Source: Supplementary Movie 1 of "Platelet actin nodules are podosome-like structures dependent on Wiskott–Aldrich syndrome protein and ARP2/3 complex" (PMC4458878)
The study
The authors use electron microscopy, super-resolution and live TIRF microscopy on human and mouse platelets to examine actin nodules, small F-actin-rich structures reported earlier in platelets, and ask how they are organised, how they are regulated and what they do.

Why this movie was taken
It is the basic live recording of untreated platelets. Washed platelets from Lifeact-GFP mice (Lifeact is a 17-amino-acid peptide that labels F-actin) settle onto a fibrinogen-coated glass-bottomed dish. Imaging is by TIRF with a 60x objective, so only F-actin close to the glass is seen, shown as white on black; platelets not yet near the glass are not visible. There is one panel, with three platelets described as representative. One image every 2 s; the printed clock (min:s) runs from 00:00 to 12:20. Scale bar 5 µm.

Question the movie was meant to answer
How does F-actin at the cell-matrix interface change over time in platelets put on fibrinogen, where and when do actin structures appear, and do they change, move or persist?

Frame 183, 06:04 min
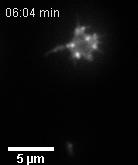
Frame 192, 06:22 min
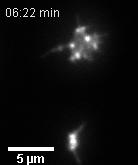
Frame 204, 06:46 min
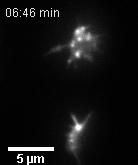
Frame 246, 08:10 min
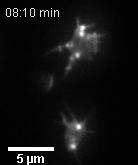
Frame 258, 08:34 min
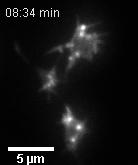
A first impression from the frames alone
A mid-shaft site on one filopodium repeatedly gathers F-actin and appears to put out a side branch. Seen: the shaft widens into a patch at 05:16, is a distinct bead at 05:38, weakens around 06:04, and is bead-like again at 06:22, 06:40 and 07:02. It is again marked at 08:06-08:10, triangular at 08:34, and by 08:48 carries a short process angled off the shaft that is still hinted at around 09:08. A small triangular widening is present again at 10:12. The bead lies at roughly the same part of the shaft through most of this. Inference: a semi-stable adhesion under the filopodium may repeatedly recruit a branched-actin nucleator, acting as a miniature nodule outside the cell body and a seed for filopodial branching. The notes treat these as separate episodes rather than one recurring site.

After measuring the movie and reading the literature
Actin knot recurs on one platelet filopodium
On one thin protrusion of one spreading platelet, a knot of actin brightens and weakens at nearly the same spot over about four minutes, and one short side spike grows from it late on.

This is one filopodium on one platelet, and the molecules behind it were not tested: there is no Arp2/3, WASp, integrin or membrane marker and no epifluorescence of this shaft.

A local widening with extra F-actin sits partway along the left filopodium of the first platelet. A kymograph shows bright phases at about frames 154-178, 187-227 and 243-285. Their positions, 1.17, 1.22 and 1.22 um along the line, differ by less than a pixel, while the cell drifts by no more than about 0.06 um. So the first reader's single site is right. 'Three rounds' is generous: the first dip is partial, and a fixed-threshold detector finds two episodes, 153-227 and 239-284. The widening at 10:12 is a residue.

The bead is wider (0.48-0.63 um) than the distal shaft (about 0.35 um), does not brighten in step with its flanks, and does not follow the cell body or the base nodule. From about frame 257 a thin process grows from it, reaching 1.17 um at 268-271 against at most 0.61 um on empty lines; earlier spurs are barely above that level.

The best reading is a branched-actin patch partly lost and rebuilt at a persisting spot. Against it, the site stays wide in the gaps, so one lasting swelling or contact that moves in and out of the TIRF field remains a serious rival; the paper measures such z-movement in nodules. The branch may also have been prompted by a process of the third platelet, which came within about 0.7 um just before. The bead itself began about 90 frames earlier. Adhesion beneath it is a guess.

It did not generalise. Of five processes tested here, this one alone shows strong loss and return at a fixed spot; on others beads were brief, absent, steady or wandering. Movie 2 is too short with faint filopodia, and Movie 3 has no long filopodia.

Figure 6a shows this filopodium but marks other platelets, and the passages I read do not describe shaft beads or branching. The nearest paper I opened, PMC2639383, already shows Arp2/3 patches coming and going with actin in fibroblast filopodia, and side-branched filopodia. What is left as new is the platelet, the held position and one branch from it. I rate it a new case of a known kind, of modest interest.

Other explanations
(1) One persistent swelling, kink or contact whose F-actin moves in and out of the evanescent field (about 30%). FOR: TIRF only; paper measures nodule z-movement of up to about 110 nm; width persists in gaps; detector merges two phases; distal shaft dimmest when the site is brightest in the first phase. AGAINST: a uniform shaft dipping would not be locally broad, flanks do not rise in step, and it does not by itself give a growing branch.
(2) Contact with the third platelet as trigger of the branch (about 20% for the branch, near 0 for the bead). FOR: its thin process came within about 0.7 um of the bead at frames 252-256, just before the branch began near 257. AGAINST: the bead began about 90 frames before that platelet appeared; the branch lengthens from the bead while the neighbour's process withdraws.
(3) Beads travelling along the shaft (about 7%). FOR: outward spread to about 1.8-1.9 um at frames 227-234, less clear at 178-186 and 283-288. AGAINST: bright phases stay within 0.04 um; the anticorrelation with distal signal is not significant (p = 0.17).
(4) Drift, repeated frames or whole-field flicker (<2%): excluded by checks.

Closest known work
Nearest: PMC2639383 (opened): Arp2/3 patches in filopodia of spreading fibroblasts appear, disappear and change size with RFP-actin increases, hold cortactin and free barbed ends; side-branched filopodia are a scored class; Arp2/3 with vinculin noted at bends (unpublished data). Same: transient actin patches on filopodial shafts. Differs: fibroblasts, puncta said to move both ways, local adhesion not needed. Left as new: the platelet, a fixed position held through a loss and return, and one branch seen growing from that spot (n = 1).
PMC4458878 (source, opened): WASp/Arp2/3-dependent nodules in the platelet body.
PMC4167701 (passages): integrin adhesions on filopodial shafts; fibroblasts, integrin not actin.
PMC2910478 (passages): uneven actin-binding proteins along filopodia.
PMC5274539 (passages): cortactin/HS1 not needed for platelet nodules or filopodia.
PMC7281675 (passages): platelet filopodia on fibrinogen; no shaft actin beads in those passages.
PMC5651867 (abstract only): Arp2/3 and integrin at filopodium tips before a second extension; tip, not shaft.
PMC8960877 (abstract only): filopodia twist and buckle; bears on rival 1.

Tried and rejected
Body or base-nodule flicker as cause: no positive correlation. Travelling bead: position sd 0.04 um in bright phases. General outward transfer at phase ends: p = 0.17. Regular period: autocorrelation peak only 0.35, no period claimed. First automatic branch length returned zero even where the branch is plain; replaced by a ridge test along a hand-traced line that passed its positive control, though its mean contrast beside the bright bead is negative at most times and positive only at 268-271. Generality: the same bead detector on four other processes of this movie found two brief beads at 1.69 and 1.59 um on one (27 of 165 frames), none on the top one (2 of 311), a steady bead without recurrence on the third platelet's process, and beads at wandering positions (sd 0.26 um) on the second platelet's. Epi check in Movie 2: no bead to compare. First script failed on a missing module.

